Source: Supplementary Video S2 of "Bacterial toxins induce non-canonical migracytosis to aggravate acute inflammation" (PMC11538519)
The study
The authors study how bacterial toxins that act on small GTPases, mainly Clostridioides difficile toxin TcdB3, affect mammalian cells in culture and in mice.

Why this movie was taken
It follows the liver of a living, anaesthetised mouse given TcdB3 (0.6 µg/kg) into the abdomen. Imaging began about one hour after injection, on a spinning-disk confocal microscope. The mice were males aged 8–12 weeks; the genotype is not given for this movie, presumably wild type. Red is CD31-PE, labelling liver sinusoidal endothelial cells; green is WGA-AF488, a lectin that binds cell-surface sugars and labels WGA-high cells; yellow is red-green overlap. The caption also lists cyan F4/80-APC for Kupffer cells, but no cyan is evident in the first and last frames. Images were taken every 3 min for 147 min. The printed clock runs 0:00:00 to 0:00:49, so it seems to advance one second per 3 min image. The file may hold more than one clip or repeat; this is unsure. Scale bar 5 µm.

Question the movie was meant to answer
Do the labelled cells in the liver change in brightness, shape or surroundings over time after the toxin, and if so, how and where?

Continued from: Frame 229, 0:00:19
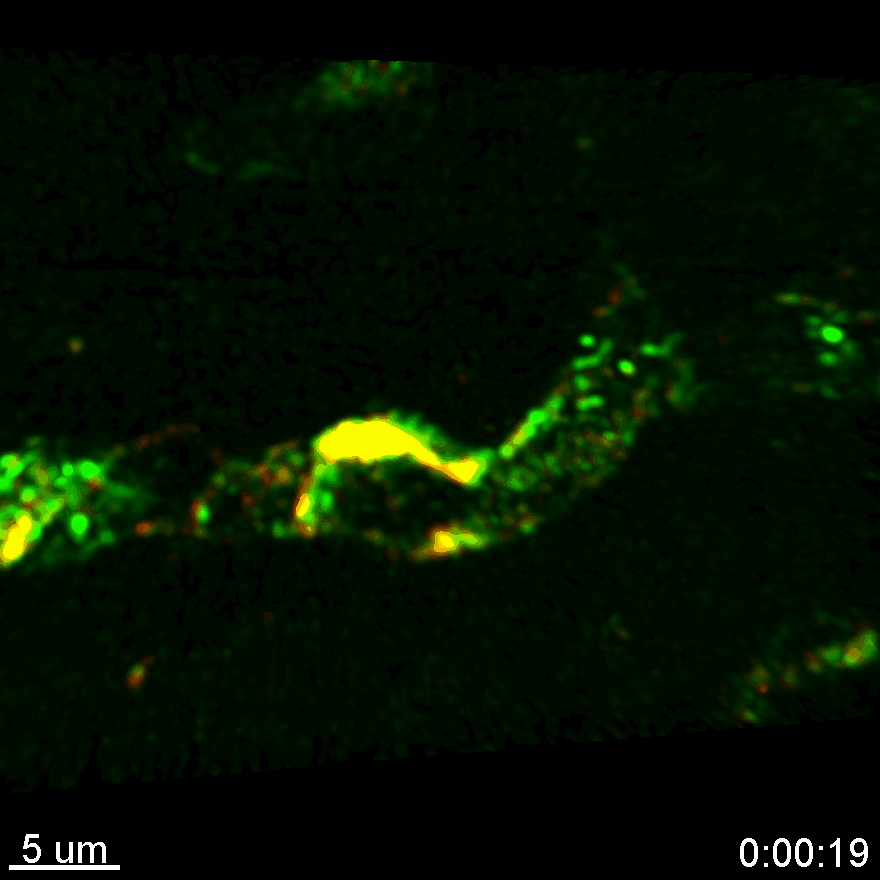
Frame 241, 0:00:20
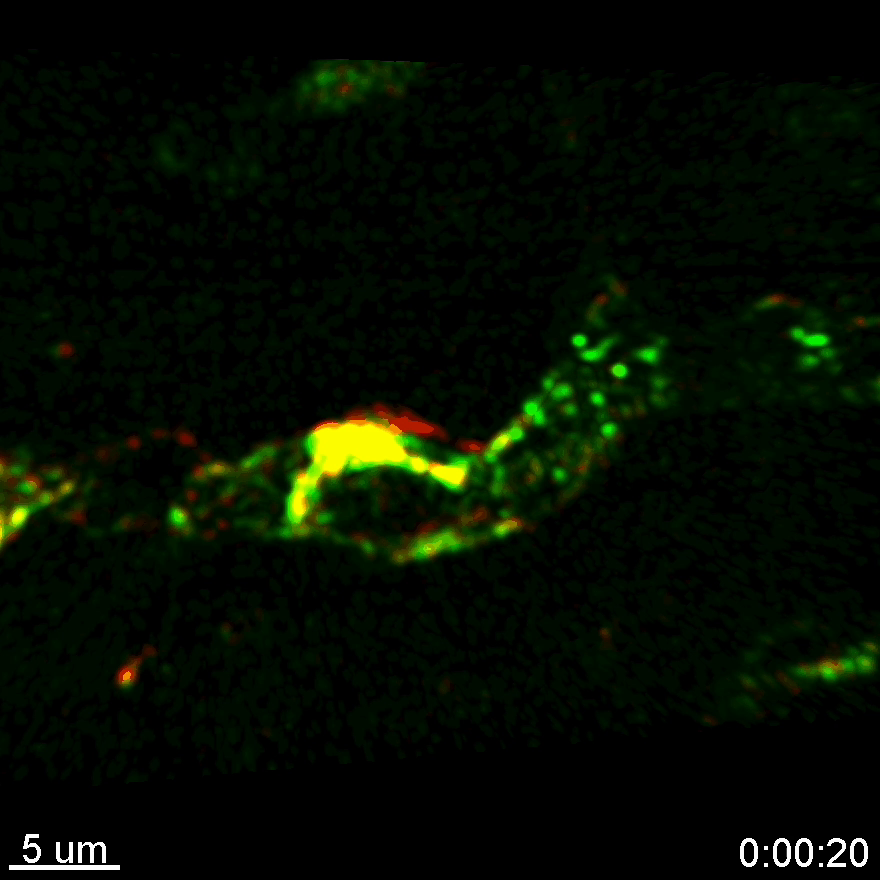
The far-end WGA-rich mesh was transient: within one 3-min step it gives way to a short oblique CD31–WGA strand with weaker speckle, too large a loss to explain by the slight sideways shift of the field. This second reversal favours a grazed wall or brief depth change over a WGA-high cell spreading along the sinusoid.

Where the oval lies, membrane connects more clearly across the open tube. The strut thickens and runs without a break into the wedge, forming a bent cap over the lumen. A CD31-dominant strip reappears on the wedge's hepatocyte side, where WGA fringed it before. It could be the endothelial lining behind an attached cell, or one leaf of a fold; movement between the two channel exposures could also offset the labels. The facing wall's compact overlap spot gives way to a longer, WGA-rich band.

At the bend, WGA puncta stand out as more separate dots, consistent with vesicles, though lower background also sharpens them. No endothelial break is evident.

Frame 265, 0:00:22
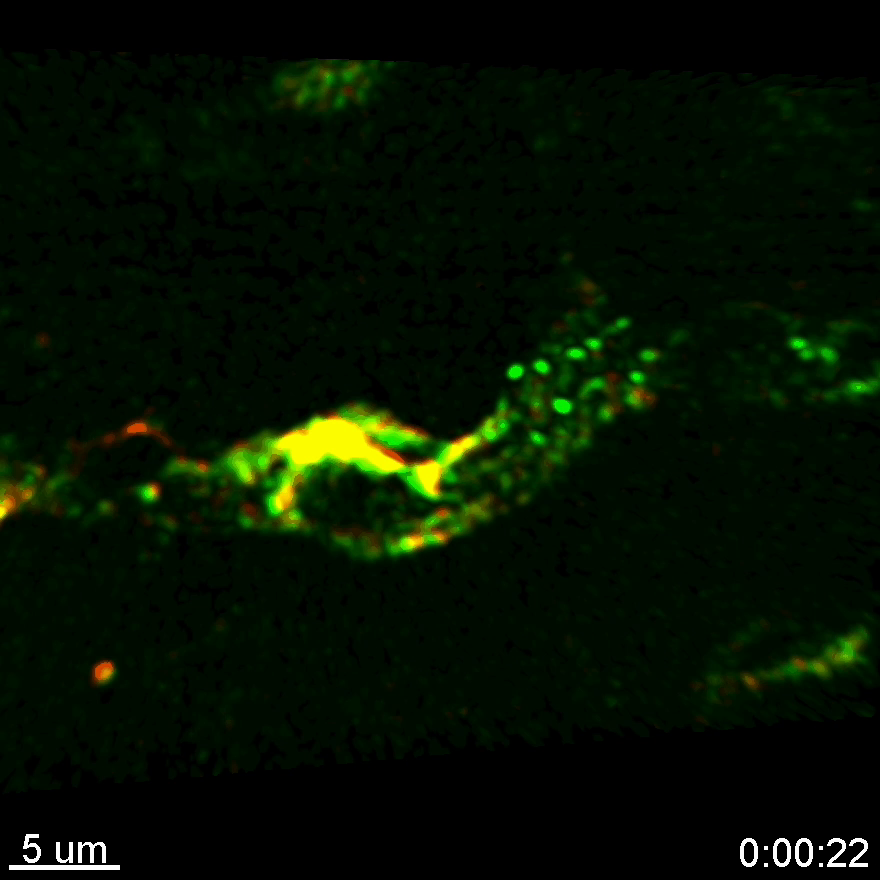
The membrane on the inner wall of the bend now reads as two layers that meet again downstream, while the sinusoid stays open. In the first 3-min step, the CD31-dominant strip behind the wedge gives way to weaker mixed label. In the second, it becomes a CD31–WGA band about 4 µm long, separated from the wedge by a narrow gap, and the wedge's knobbed tip joins the bend's inner wall. The strip's CD31-only look was therefore temporary, so channel offset probably contributed. A cell attached inside the lining, or an endothelial fold rejoining it, fits; focus could also make the join appear.

The strut first thickens into a smooth arch with the wedge, then thins and weakens, so its earlier thickening did not last. Upstream, an arched CD31-rich wall segment appears and persists, thinner.

At the bend, distinct round WGA puncta persist and later string along the inner wall. This supports discrete vesicles or surface clusters over pure speckle, but does not establish uptake or toxin injury.

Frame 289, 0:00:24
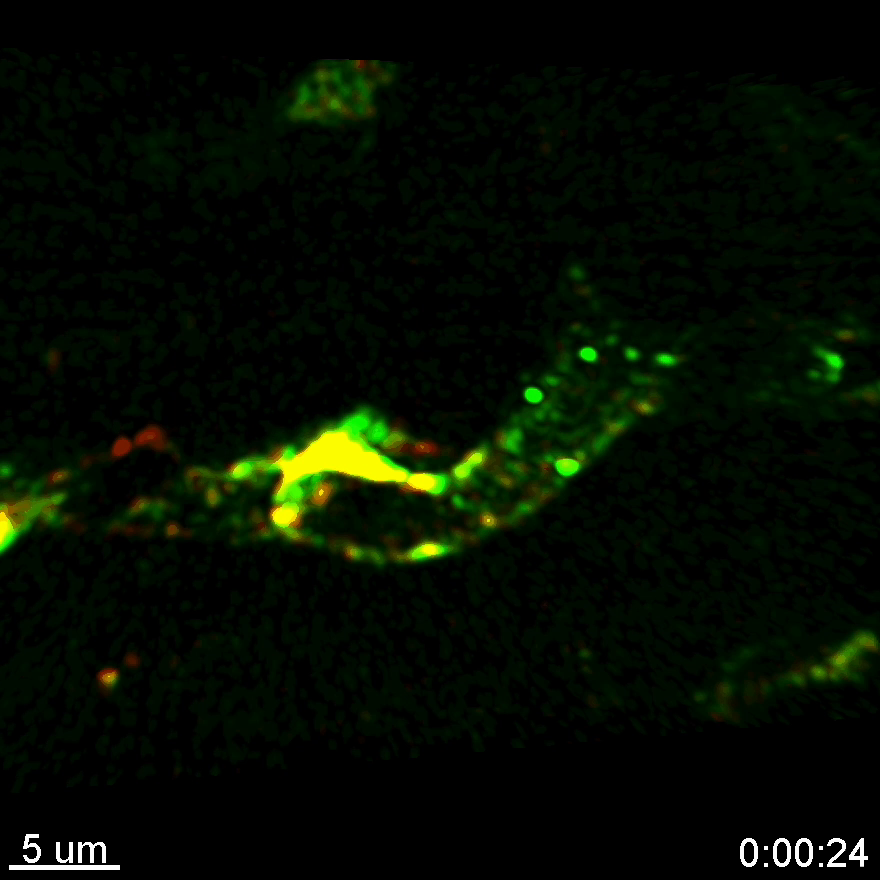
The attached layer on the inner wall separates from the bend again while the sinusoid stays open, so the join in my last note was temporary. In the first 3-min step, the second layer loses its banded look and becomes a WGA-rich hump behind the wedge. In the second, the hump splits into WGA lumps near the apex and a faint CD31-rich strip, as the wedge slims and its tip leaves a small gap. The strut re-forms without a break, ending in a compact CD31–WGA foot on the facing wall. An attached cell with a flexible edge or an unsteady endothelial fold fits, as does focus drift.

At the bend, many small WGA puncta give way to four or five, some larger. If the largest is the same one throughout, it moves about 2 µm in two steps to the outer wall, favouring a mobile vesicle or a particle in the lumen. Upstream, the CD31-rich arch breaks into spots and only partly returns, which could be focus; no toxin injury is established.

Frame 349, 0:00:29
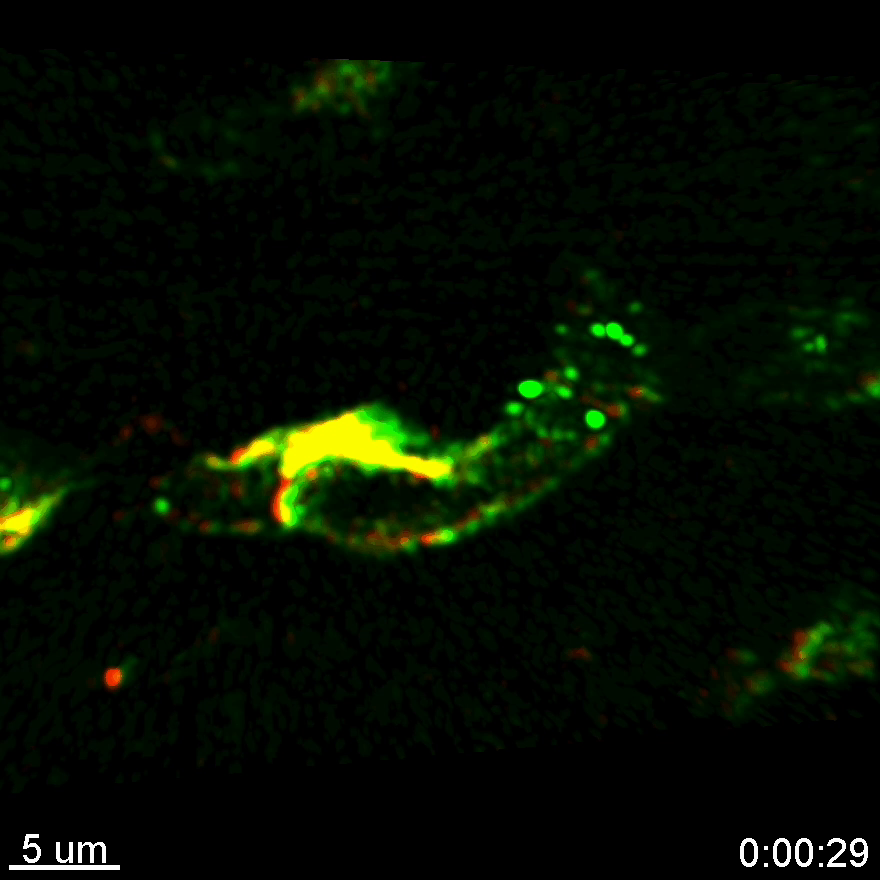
The attached structure on the inner wall of the bend holds its place over these 15 minutes and ends bulkier, while the vessel wall just upstream nearly disappears. Its second layer reappears in stages: a CD31-rich patch behind the wedge becomes a WGA-lined, then mixed, branch that meets the inner wall. In the last 3-min step the gap between them fills, leaving a body about 7–8 by 3 µm. A folded endothelium or a flattened attached cell still fits, as does a thicker slice entering focus. The strut stays unbroken; its final split into CD31 and WGA sides probably reflects movement between exposures, since an isolated spot elsewhere is offset similarly.

Upstream, the CD31-rich arch fades and an almost unlabelled stretch about 2–3 µm long separates the far-end cluster from the rest. Label in other vessels does not fall, so this is wall leaving focus or membrane withdrawing, not general bleaching.

At the bend, bright round WGA puncta become more conspicuous and some reach about 1 µm. The one near the outer wall shifts about 2 µm into the bend over the last three steps, if it is the same. Endosomes loaded with lectin could look like this. So could migrasomes, vesicles of 0.5–3 µm that form on fibres left by retracting cells (PMC11103717) and bind WGA strongly (PMC6389894). No fibre is resolved here, and neither uptake nor a toxin effect is shown.

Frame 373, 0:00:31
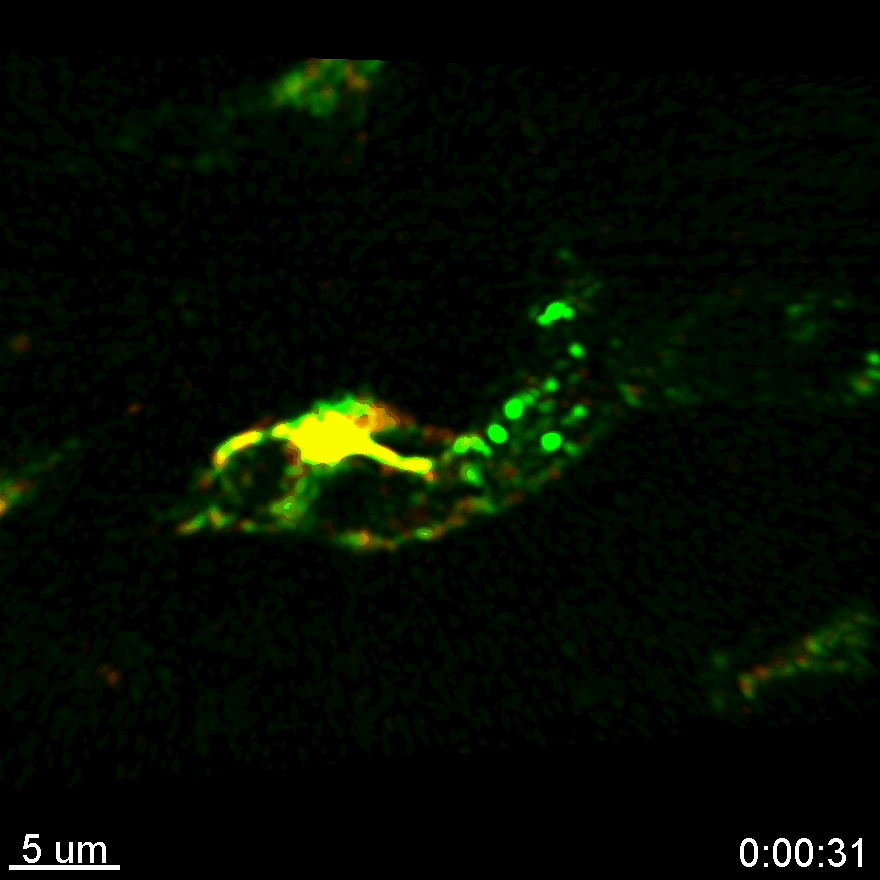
The structure on the sinusoid's inner wall thins again over these two 3-min steps, so the bulk in my last note was temporary. The gap behind its slender tip reopens, leaving a compact CD31–WGA body about 4–5 µm long and a CD31-rich strip on the hepatocyte side. The strut loosens first into a diffuse mixed patch and stays weak, so the partition is probably flexible or tilting out of the plane.

Upstream, a WGA-speckled mesh briefly bridges the unlabelled stretch to the far-end cluster, then is lost, leaving about 5 µm with almost no label. A curved overlap band enclosing a dark pocket about 4 µm wide now forms the body's upstream end. The brief bridge implies that vessel continues at another depth, so the empty stretch need not mean closure or a broken wall, but an open tube can no longer be traced there. The pocket could be a cell outline or a folded lining.

At the bend, large WGA puncta persist, and several now lie along the inner wall toward the tip. Their persistence favours discrete vesicles or particles over speckle, but neither their origin nor toxin injury is established.

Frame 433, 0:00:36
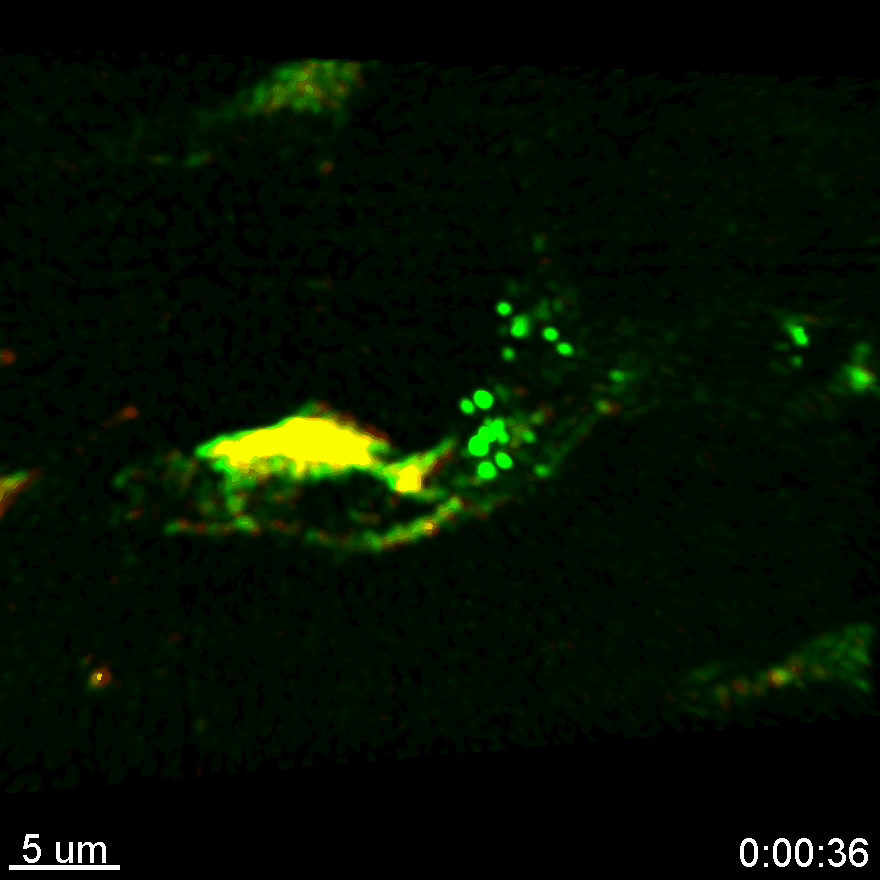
The membrane on the sinusoid's inner wall consolidates over these 15 minutes into a body that stands apart from the labelled vessel upstream. In the first two 3-min steps, the curved band upstream shortens, then joins the compact body, and its dark pocket gives way to speckle. The resulting CD31–WGA body, about 8–9 by 2–3 µm, keeps that form through later images. Its tip becomes a knob about 1.5 µm wide, with a short strand reaching toward the bend's inner wall. A spreading attached cell, a contracting endothelial cell or a gathered fold fits; the lost pocket now looks less like a stable cell outline. A CD31 fringe appears midway, but an isolated spot shifts too, so it is probably movement between exposures.

The facing wall and a faint speckled margin still enclose a dark lumen under the body, but about 4–5 µm beyond its upstream end stays almost unlabelled, so the empty stretch is no longer a one-image lapse.

At the bend, discrete WGA puncta now dominate the mesh and collect near the inner wall. They touch in a cluster, then separate again, weakening my suggestion of fusion. Another group on the far arm holds its place against the tissue, as anchored vesicles would. Endosomes or migrasomes both remain possible; without an untreated comparison, toxin involvement remains open.

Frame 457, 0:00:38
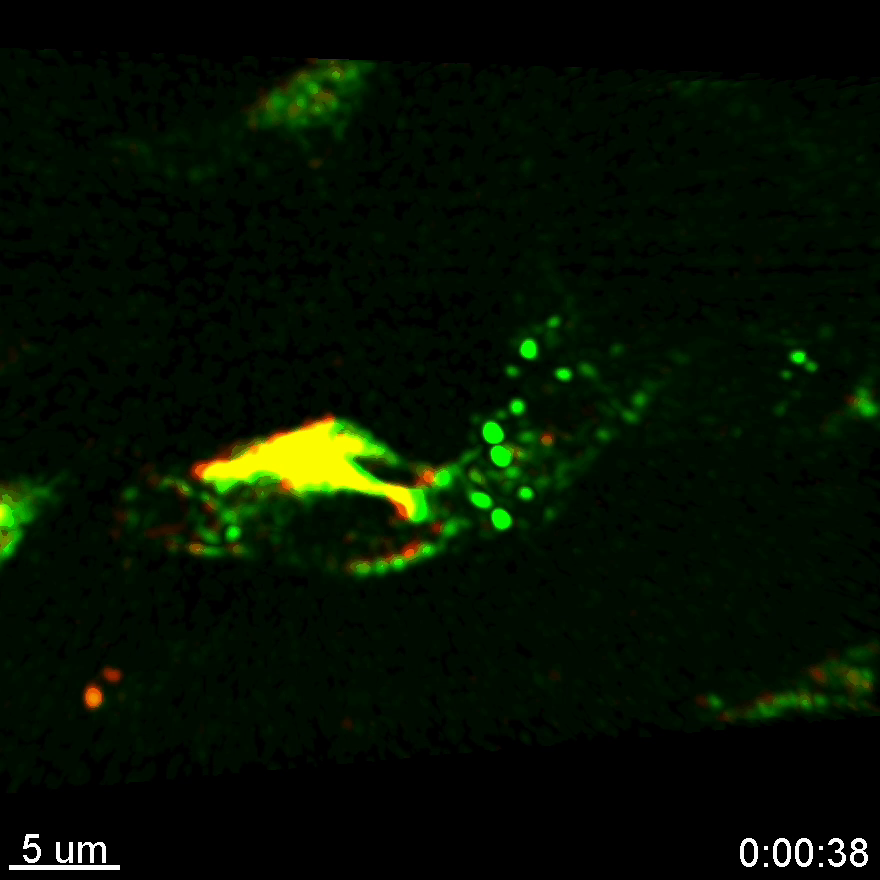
The membrane on the inner wall stays attached but forks at its downstream end. In the first 3-min step its knob merges with the body. In the second, it becomes a slender CD31–WGA tongue, with a WGA-rich branch behind it and a dark gap about 3 µm long between them. The knob was therefore a changing edge, which fits a cell process or two leaves of an endothelial fold. The CD31 fringe along the body could be movement between exposures in the first image, where an isolated spot is also offset, but not clearly in the second, where that spot is aligned.

The facing wall fades in the first step, then breaks into beads, leaving about 4–5 µm with little label. This could be real thinning or loss of accessible label, but similar patchiness has reversed with focus, so an endothelial gap is not shown. The stretch upstream of the body also stays nearly unlabelled for over 3 µm.

At the bend, WGA puncta first touch in chains, then separate into round spots up to about 1 µm. They behave as discrete mobile vesicles or particles, again without evidence of fusion or a toxin-specific response.

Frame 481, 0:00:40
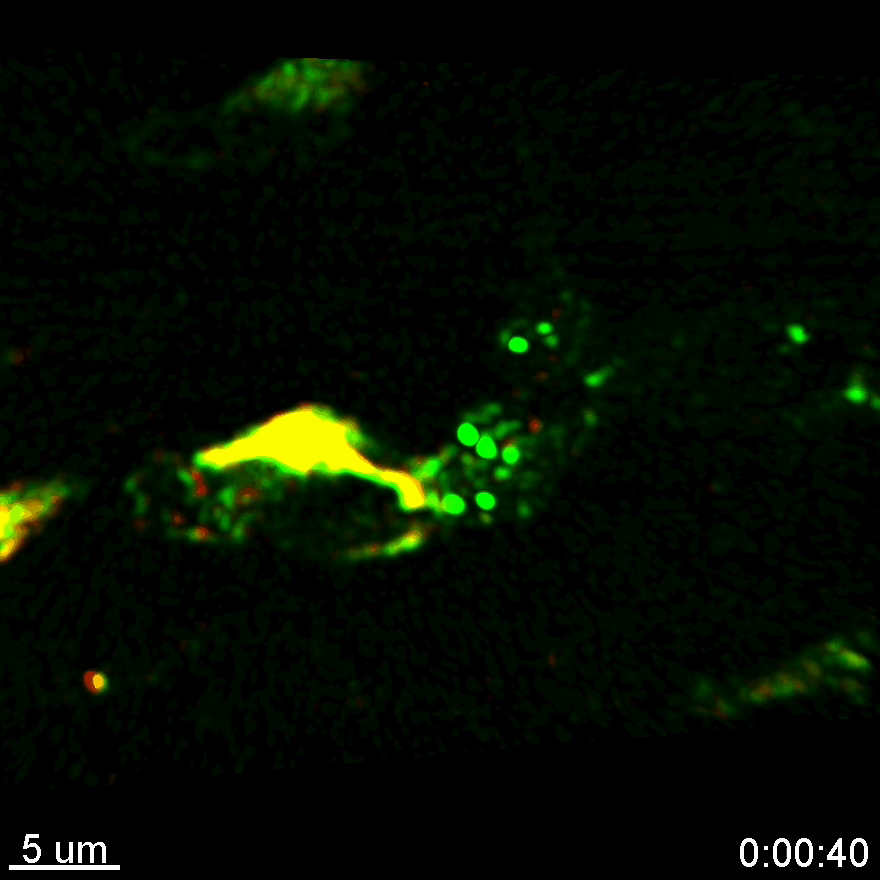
The attached structure on the sinusoid's inner wall draws back into a single outline above a persisting dark lumen, so its fork did not last. In the first 3-min step the rear branch shifts from WGA-rich to CD31-rich, ending in a mixed spot near the bend. In the second, the branch and spot are lost, leaving a domed CD31–WGA body with one slender tail, about 10 µm in total. Its thickest part and tail persist, fitting a flattened attached cell with changing edges, a contracted endothelial cell or a shifting fold. The branch's rapid label swap suggests movement between exposures, and its loss could be a focus change.

On the facing wall, beads first read as a smoother strip, then shorten to about 3 µm; wall thinning is still not separable from depth change. The upstream link to the far-end cluster remains mostly unlabelled.

At the bend, two touching WGA puncta give way to one larger spot beside a dimmer one, then a touching pair is again visible. This fits vesicles or particles overlapping and separating, not lasting fusion. No toxin-specific change can be singled out.

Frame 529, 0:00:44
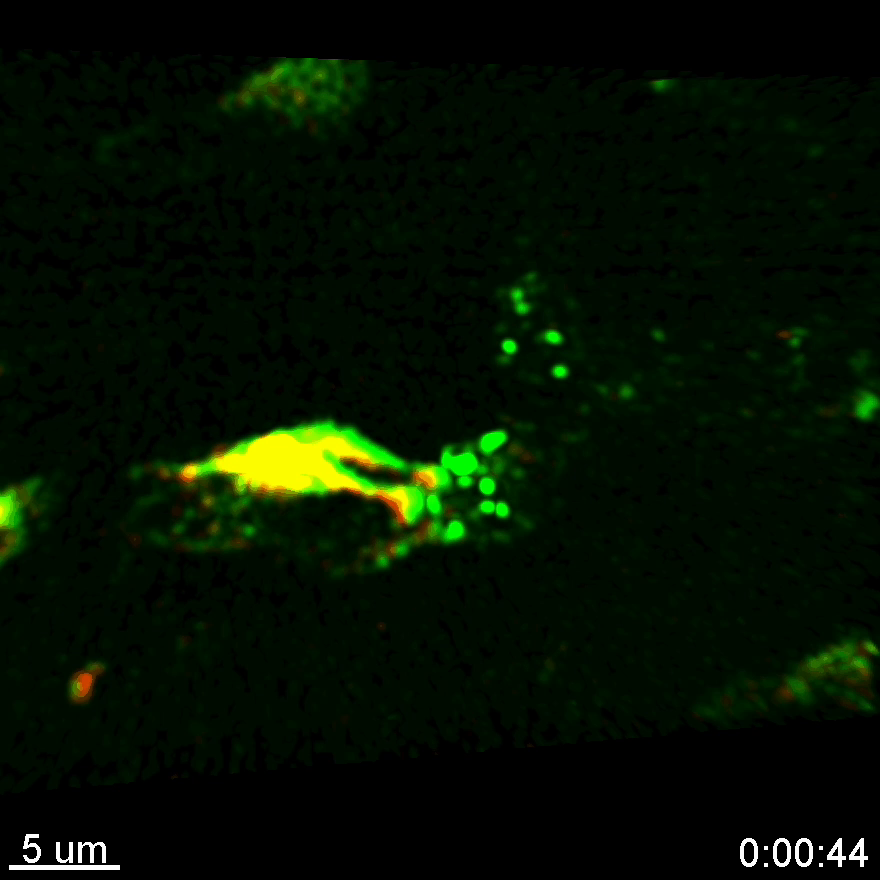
The attached structure on the sinusoid's inner wall regains its two layers, and this time keeps them to the end of the interval. In the first 3-min step the rear branch returns, with a dark slit about 3 µm long behind the tail, and both remain traceable through the following nine minutes. My last note called the fork short-lived. Its return in the same place suggests a double layer that briefly closed or left focus, fitting an endothelial fold or a cell flattened against the lining. The branch's changing WGA–CD31 balance is unexplained: movement between exposures could contribute, but an isolated spot elsewhere is not displaced in the same direction.

The facing wall's compact strip weakens after the first step into faint beads, though an unlabelled lumen about 3 µm wide remains under the body; thinning and depth change are still inseparable. Upstream, about 5 µm without label now separates the body from the far-end cluster.

At the bend, the fine WGA mesh fades while discrete puncta persist, including along its far arm. Two elongated puncta touch, then appear as a lumpy cluster beside a separate spot. Puncta outlasting the mesh could be vesicles left by a withdrawing WGA-high cell, or endosomes in wall whose fine surface has left focus; toxin involvement remains unproven.

